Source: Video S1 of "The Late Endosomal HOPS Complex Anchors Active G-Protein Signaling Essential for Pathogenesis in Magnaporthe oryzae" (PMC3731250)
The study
The authors use live-cell confocal imaging to ask where components of the G-protein/cAMP cascade sit inside the fungus while it senses a surface and begins to form its infection cell, the appressorium.

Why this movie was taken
It is part of the basic description of Rgs1, a negative regulator of G-protein signalling. The strain is wild-type background expressing Rgs1-mCherry (pseudocoloured yellow), filmed 4 h after inoculation on an inductive surface, without drug treatment. At this 'hooking' stage a conidium has put out a germ tube whose tip is becoming an incipient appressorium; these parts are not labelled in the frames and there is no outline or brightfield channel. Single panel. Each frame is a maximum intensity projection of five confocal slices. Printed clock 0.0 to 17.4 s over 30 frames, about 0.6 s apart. Scale bar probably 10 µm (as in the related figure; not stated for the movie).

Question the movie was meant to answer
What form does the Rgs1-mCherry signal take in the cell, and how, if at all, does its position or shape change over seconds?

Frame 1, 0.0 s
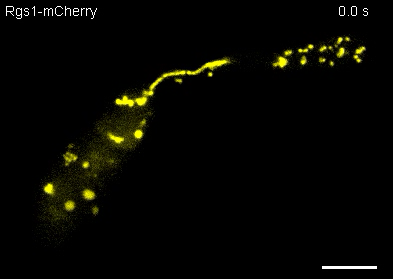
The rice blast fungus is sensing a surface here: a conidium, at the wider, hazier end, has extended a germ tube whose far end is probably the hooking tip that will become the appressorium. In this fungus, inductive surface cues activate Gα proteins such as MagA, which stimulate adenylate cyclase; the resulting cAMP, largely through PKA, promotes appressorium formation. Rgs1 restrains this by speeding GTP hydrolysis on Gα, so where Rgs1 sits could determine where signalling is switched off. The movie asks whether that location is fixed or changes within seconds.

At the start, Rgs1 is concentrated on discrete structures rather than spread through the cytosol or tracing the cell outline, which points to internal membranes. The conidium holds mostly rounded bodies, with short rods and clusters, over a faint haze that could be diluted Rgs1 or autofluorescence. A continuous tubule, roughly 15 µm long if the bar is 10 µm, runs from the conidium's neck along the germ tube. Beyond a nearly empty stretch, many small puncta crowd the distal end. This tubulo-vesicular form would suit dynamic endosomes or vacuoles, but without a second marker the compartment is unidentified, and projection could merge neighbouring vesicles. One frame cannot show movement.

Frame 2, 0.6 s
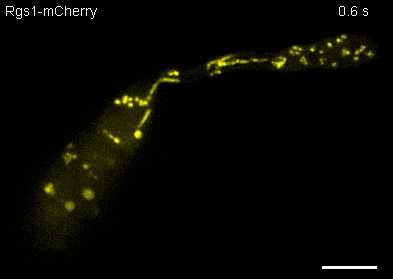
Rgs1-bearing membranes rearrange within 0.6 s, so their arrangement is not fixed. The long tubule is no longer continuous: a shorter arm bends out of the conidium's neck, a gap of about 5 µm follows, and forked, beaded tubules now cross the formerly empty stretch to the cluster at the base of the hooking end. A straight rod about 4 µm long has also appeared beside a rounded body in the conidium.

Breakage and extension of tubules could produce this, probably with motors pulling along microtubules. But bridging about 8 µm in one interval implies over 10 µm/s, faster than the few µm/s typical of fungal endosomes, so some tubules may simply have entered the imaged slices, and slices taken in sequence could split one moving tubule into a fork. The large rounded bodies deep in the conidium barely move, whereas the hook's puncta are rearranged. Haze now fills the germ tube and hook, but overall contrast also shifted, so this need not be Rgs1 release.

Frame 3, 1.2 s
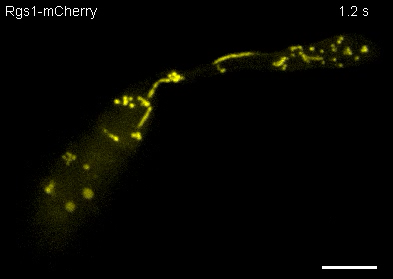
Rgs1-bearing membranes shift between tubule and vesicle-like forms while keeping to much the same paths. In the germ tube, the forked, beaded array gives way to one smooth tubule about 8 µm long with a small curl at its conidial end, and the strand reaching toward the hook's base dims to a faint thread that still spans most of the gap. Membrane may have been drawn out of that strand by merging or retraction, or the strand may have partly left the imaged slices; the single tubule also keeps open the idea that the fork was one moving tubule caught twice.

At the conidium's neck, the bent arm keeps its course, but its far end is now a knot of puncta, through local beading or vesicles gathering there. The rod inside the conidium holds its position while the round body at its end becomes lobed. In the hook, a tubule of about 3–4 µm appears among the puncta. Such stable courses suggest guidance by a track, probably microtubules. The deep conidial bodies again barely move, so Rgs1 seems to occupy both mobile and nearly static compartments.

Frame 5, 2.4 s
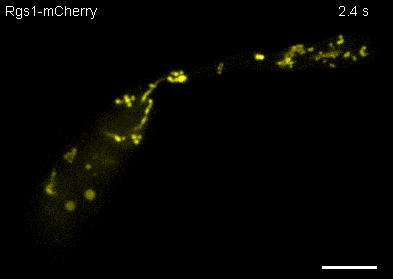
Rgs1-bearing membrane in the germ tube has gone from an extended tubule to compact bodies. Within 0.6 s the 8 µm tubule disappears, and a bright body sits near where its hookward end was, with only the small curl left at the other end; both then stay nearly still. Rapid recoil of a tubule released from tension would fit, as would travel into the hook, where strands at the base briefly lengthen and then bunch up. Focus loss alone would not readily explain the new bright body.

At the neck, the knot becomes a bright body with smaller vesicles, while its arm shortens and then reaches back along its old course, supporting a persistent track. The conidium's flanking tubule turns beaded, perhaps pearling before fission or carrying local swellings; separation is not resolved. A deep irregular body now extends a 3 µm arm, so my "nearly static" description holds only for the large round bodies, which could be vacuolar.

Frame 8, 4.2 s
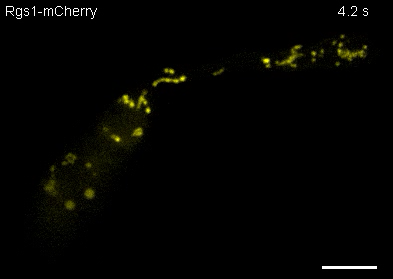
Rgs1-bearing membrane converts in both directions within two seconds: one tubule breaks up while another forms. The beaded tubule along the conidium's flank opens into separate segments by 3.0 s, leaving puncta near the neck and a stub drawn into a compact body deeper in. This strengthens the pearling-then-fission reading, although invisible thin links or focal drift remain possible. At the neck, the arm loses its link to the knot, which then spreads into a smooth strand about 6 µm long with two puncta beside it. Motor pulling or vesicle fusion could do this, probably along a microtubule.

The deep body that extended an arm leaves a separate punctum where the arm's end was. Another irregular body, closer to the neck, resolves into a ring nearly 2 µm across, suggesting Rgs1 on the bounding membrane of an endosome or small vacuole, or a curled tubule. The filled round bodies stay put; they may hold mCherry in their lumen. In the hook, the middle strand gives way to a cluster nearer the tip, so membrane there probably moves distally, while the germ tube's bright body shifts only about 1 µm hookward.

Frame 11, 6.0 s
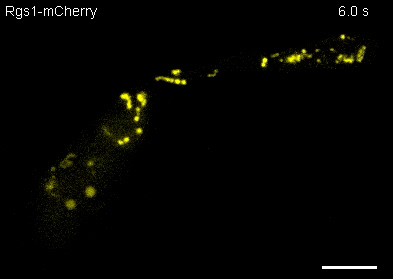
Rgs1-bearing membrane keeps remodelling, now mostly by local curling, beading and regrouping. In the part of the conidium nearest the neck, puncta on one flank draw into a smooth curved tubule by 5.4 s, through fusion or stretching of linked beads. On the other flank, a forked strand becomes a rod with a separate curved body; by 6.0 s it is a compact mass with puncta trailing about 3 µm deeper, again suggesting pearling.

The deeper ring opens into a C and then an irregular strand, so a closed vesicle fits less well. A curled tubule would fit, as would an open-sided late endosome: in Neurospora, Rab7-marked prevacuolar compartments appear as rings or horseshoes 1–3 µm across that reshape within seconds (PMC10124863). Farther forward, a lobed body tightens to a punctum beside a pair of beads, in an arc that may follow an unlabelled septum, nucleus or vacuole.

The neck strand straightens and beads without travelling, whereas the hook's clusters regroup. The germ tube's bright body hardly moves, as if tethered or paused. Overall contrast jumps at 6.0 s, so brighter bodies need not mean Rgs1 recruitment.

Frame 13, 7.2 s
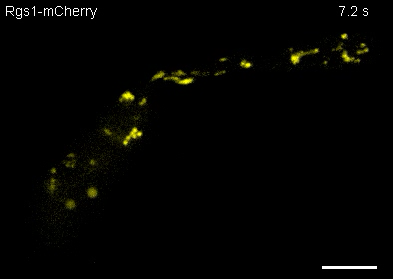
Rgs1-bearing membrane now travels back along the germ tube toward the conidium. The bright body that had been stationary moves about 3.5 µm by 6.6 s, then stops again, so it was paused rather than permanently tethered. A fainter partner, probably from the hook's base, keeps pace beside it and continues to 7.2 s, advancing about 4–5 µm per interval. Microtubule motors, perhaps dynein, could drive such stop-and-go runs, though 6–8 µm/s is faster than typical fungal endosome transport. Both bodies look rod-like in transit and compact afterward; real stretching is possible, but slices collected in sequence would also smear a moving vesicle, so I probably called some streaks tubules too readily.

In the conidium near the neck, the trailing puncta shift deeper and join the pair into a beaded chain, suggesting clustering or tethering before possible fusion. Their parent mass shrinks as a spindle-shaped piece appears in the neck, possibly exported from it. The hook's basal cluster condenses and extends a 4 µm arm distally, while the large round bodies stay put.

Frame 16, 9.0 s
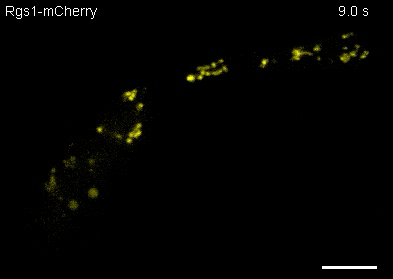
Rgs1-bearing membrane now moves predominantly toward the hook, so traffic in the germ tube runs both ways. The bright body in mid-tube, probably one of those that had travelled toward the conidium, goes about 3 µm hookward, first at roughly 2–2.5 µm/s and then more slowly. That speed suits microtubule-based endosome transport; in other fungi kinesin-3 and dynein drive opposite directions, but the motors here are unknown.

Closer to the neck, the strands withdraw about 6 µm from the conidium, fastest by 7.8 s, while their distal end holds its position. They therefore compact into two beaded rows, as if anchored or halted there. These rows stay side by side over successive frames, so they are probably distinct structures rather than one moving tubule imaged twice; they do not settle whether the earlier fork was.

In the conidium, the beaded chain smooths, forks and then bunches up, which gives no clear evidence of lasting fusion, and by 9.0 s a punctum has appeared on the flank opposite the chain. The hook's basal arm repeatedly separates from and rejoins a distal punctum, perhaps through an unresolved link. The large round bodies stay put.

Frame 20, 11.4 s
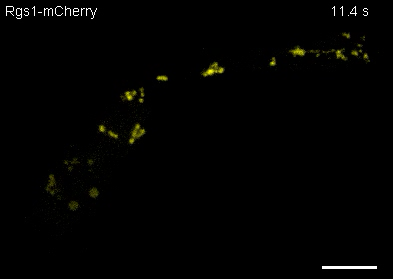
Rgs1-bearing membrane in the germ tube divides its cargo: one piece leaves for the conidium while the rest stays and condenses. The two beaded rows first become a smooth rod with a cluster beside it. By 10.2 s a short body at the conidial end is set apart, and it then runs about 6 µm toward the neck, mostly in the last 0.6 s. Fission followed by minus- or plus-end motor pulling would fit, but the body may only have been docked there. At 10.8 s it has a faint extension ahead of it, either a tubule drawn out by motors or a fast carrier caught at successive slices.

The single bright body in mid-tube reverses on its own: it jumps about 2.7 µm hookward by 9.6 s, near 4.5 µm/s, then returns about 1.6 µm over the next 1.2 s. The rod's hookward end also reaches out at 9.6 s and withdraws. Cargo carrying opposing motors, or an elastic tether, could do this.

The remaining rows collapse into a mass about 4 µm long, so any anchoring was partial. In the hook, a thin beaded strand now links the basal and distal clusters, though a passing vesicle could also leave it. In the conidium, two bodies join briefly and separate again, while the large round bodies stay put.

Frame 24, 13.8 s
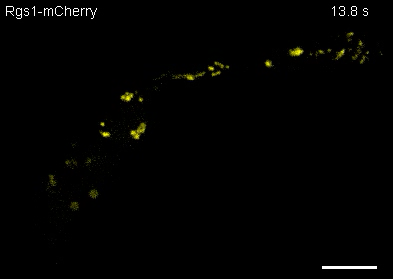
Rgs1-bearing membrane in the germ tube is drawn out again toward the conidium. The mid-tube mass first rearranges in place and separates back into two rows. One row tapers toward the neck by 13.2 s, then becomes a beaded strand about 9 µm long, while puncta and short rods stay behind. Its bright bead advances only about 2 µm in the last 0.6 s, near 3 µm/s and plausible for a motor, but the faint leading part extends faster. A motor pulling a thin tubule from a larger membrane would fit; a fast carrier smeared across slices remains possible.

The body that left earlier slows, moves about 2 µm closer to the neck, and fades to a few specks there in the last 0.6 s, more likely by leaving focus than by joining the strand, whose tip lies beside it.

In the hook, the thin link breaks into separate puncta as the basal cluster rounds up, consistent with pearling. In the conidium, one flank's cluster briefly looks hollow, then bilobed, while the large round bodies stay put.

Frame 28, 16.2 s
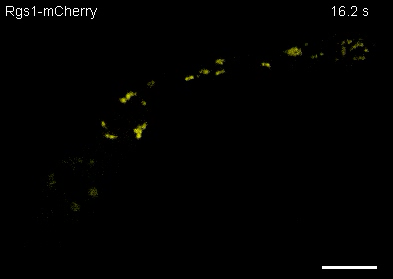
Rgs1-bearing membrane stops extending toward the conidium and divides into separate bodies. By 14.4 s the strand's faint leading part is gone, while its bright bead stays in place and looks broader, as expected if a pulled tubule snapped and part of it recoiled. A faint rod is again visible at the neck, within about 0.5 µm of where the departed body lay at 13.2 s, and stays within 1–2 µm through 16.2 s. It is therefore probably that body back in focus, although a severed strand tip cannot be excluded.

Behind the bead, puncta briefly form a curved tubule, then a fork joined to the bead by a thin thread at 15.0 s. The thread fades to specks, leaving four bodies over about 6 µm. This fits thinning and fission, though dim links may persist.

In the conidium, one flank's membrane forms an elongated ring at 14.4 s, then a Y-shaped cluster, so a looped tubule seems likelier than a stable vacuole rim. On the other flank, a compact mass stretches into a beaded rod. The hook's distal puncta regroup, while the large round bodies stay put.

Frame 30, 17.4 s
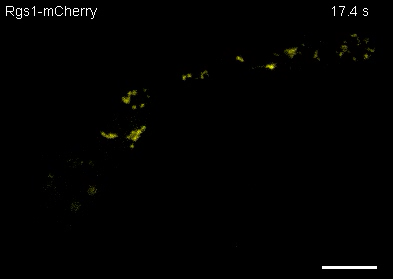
Rgs1-bearing membrane again moves toward the hook, but only part of the germ tube's group goes. One of the four bodies runs about 4 µm hookward by 16.8 s, near 7 µm/s, then stops. Its former neighbour is gone by 17.4 s, just as a body farther hookward brightens and gains a faint trailing strand. Arrival and merger would fit, but would require about 14 µm/s, so focus loss is at least as likely. The two bodies nearest the conidium stay behind and change shape, so the cargoes move independently.

In the conidium, a punctum lengthens and becomes two, suggesting fission, while on the deeper side a punctum and short strand give way to one curved rod, suggesting fusion. The neck rod fades to specks.

Over 17 s, Rgs1 stays mainly on tubulo-vesicular membranes that remodel and travel both ways, while the large round bodies barely move. Compartment identity and sites of Gα inactivation remain untested here.

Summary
Inductive surface cues activate Gα, raising cAMP and promoting appressorium formation; Rgs1 restrains this by speeding GTP hydrolysis on Gα. Here Rgs1 sits mainly on discrete bodies and tubules in the conidium, germ tube and hook. At 0.0 s a continuous tubule about 15 µm long runs from the conidium's neck. It is broken by 0.6 s, and by 2.4 s compact bodies and clusters occupy its path. Germ-tube membrane then stops and starts in both directions: toward the conidium at 6.0–7.2 s, hookward by 9.0 s, conidiumward at 10.8–13.8 s, and partly hookward again at 16.8 s. One mid-tube body even reverses alone, running hookward until 9.6 s and then drifting back. Probably motors on microtubules pull these membranes, with fusion and fission reshaping them, but none of this is labelled. Conidial clusters near the neck remodel almost in place, while two large round bodies drift only about 1 µm, together, in 17 s. The hook keeps its puncta and clusters throughout. The signal dims progressively, probably by bleaching, and display contrast steps up at 6.0 and 12.0 s, so intensity cannot be read as Rgs1 loss or recruitment.

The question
Rgs1-mCherry takes a tubulo-vesicular form: puncta, rods, beaded strands and tubules, plus rounder bodies, with weak haze and no clear plasma-membrane outline. These structures change shape within 0.6 s and move several micrometres in both directions. The movie answers clearly that Rgs1's distribution is dynamic: compare 0.0, 2.4, 7.2, 11.4 and 17.4 s, with the runs at 6.0–7.2 and 10.8–11.4 s. It answers only partly how: 0.6 s sampling, sequential slices and projection leave identities, fusion and fission uncertain, and every size and speed depends on the bar being 10 µm. By itself it does not identify the compartment, show where Gα is inactivated, or establish how typical this single cell is. The paper's companion movie helps with the first point: GFP-Rab7 marks similar tubules and puncta that carry Rgs1, as expected for late endosomes, although the printed pixel correlation is only moderate (about 0.3–0.5).

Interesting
1. The large round conidial bodies barely move while other Rgs1 membranes travel. They are probably vacuoles: in the companion movie, GFP-Rab7 rings a similar round body that Rgs1-mCherry fills. Earlier work found that Rgs1 is cleaved and that its catalytic core, expressed alone, goes to vacuoles (PMC3426613), so these bodies may hold a cleaved, retired fragment rather than working Rgs1. The immobility is clear; the vacuole reading is likely for this cell, the cleavage a guess. Test with a vacuolar dye, differently coloured tags on the two ends of Rgs1 and an immunoblot.

2. Two conidial clusters, on opposite flanks behind the neck, keep nearly the same positions from 0.0 to 17.4 s while changing shape, whereas germ-tube membranes travel. They may be held near a septum or at microtubule ends. I am fairly sure of the regional difference here, not its cause or generality: in the companion cell, membranes in this region fade from view within about 15 s, by moving or leaving focus. Test with a cell-wall stain, labelled tubulin and tracking in many cells.

3. The hook retains a basal cluster and a distal group of puncta, briefly joined by a thin strand at 11.4 s. The companion cell also keeps Rgs1 and Rab7 puncta in its hook for 75 s. This could be a local Rgs1 reserve near the surface-sensing tip. Persistence is fairly certain, function speculative. Test by photobleaching or photoconverting the hook, imaging MagA and a cAMP reporter together, and blocking microtubules.

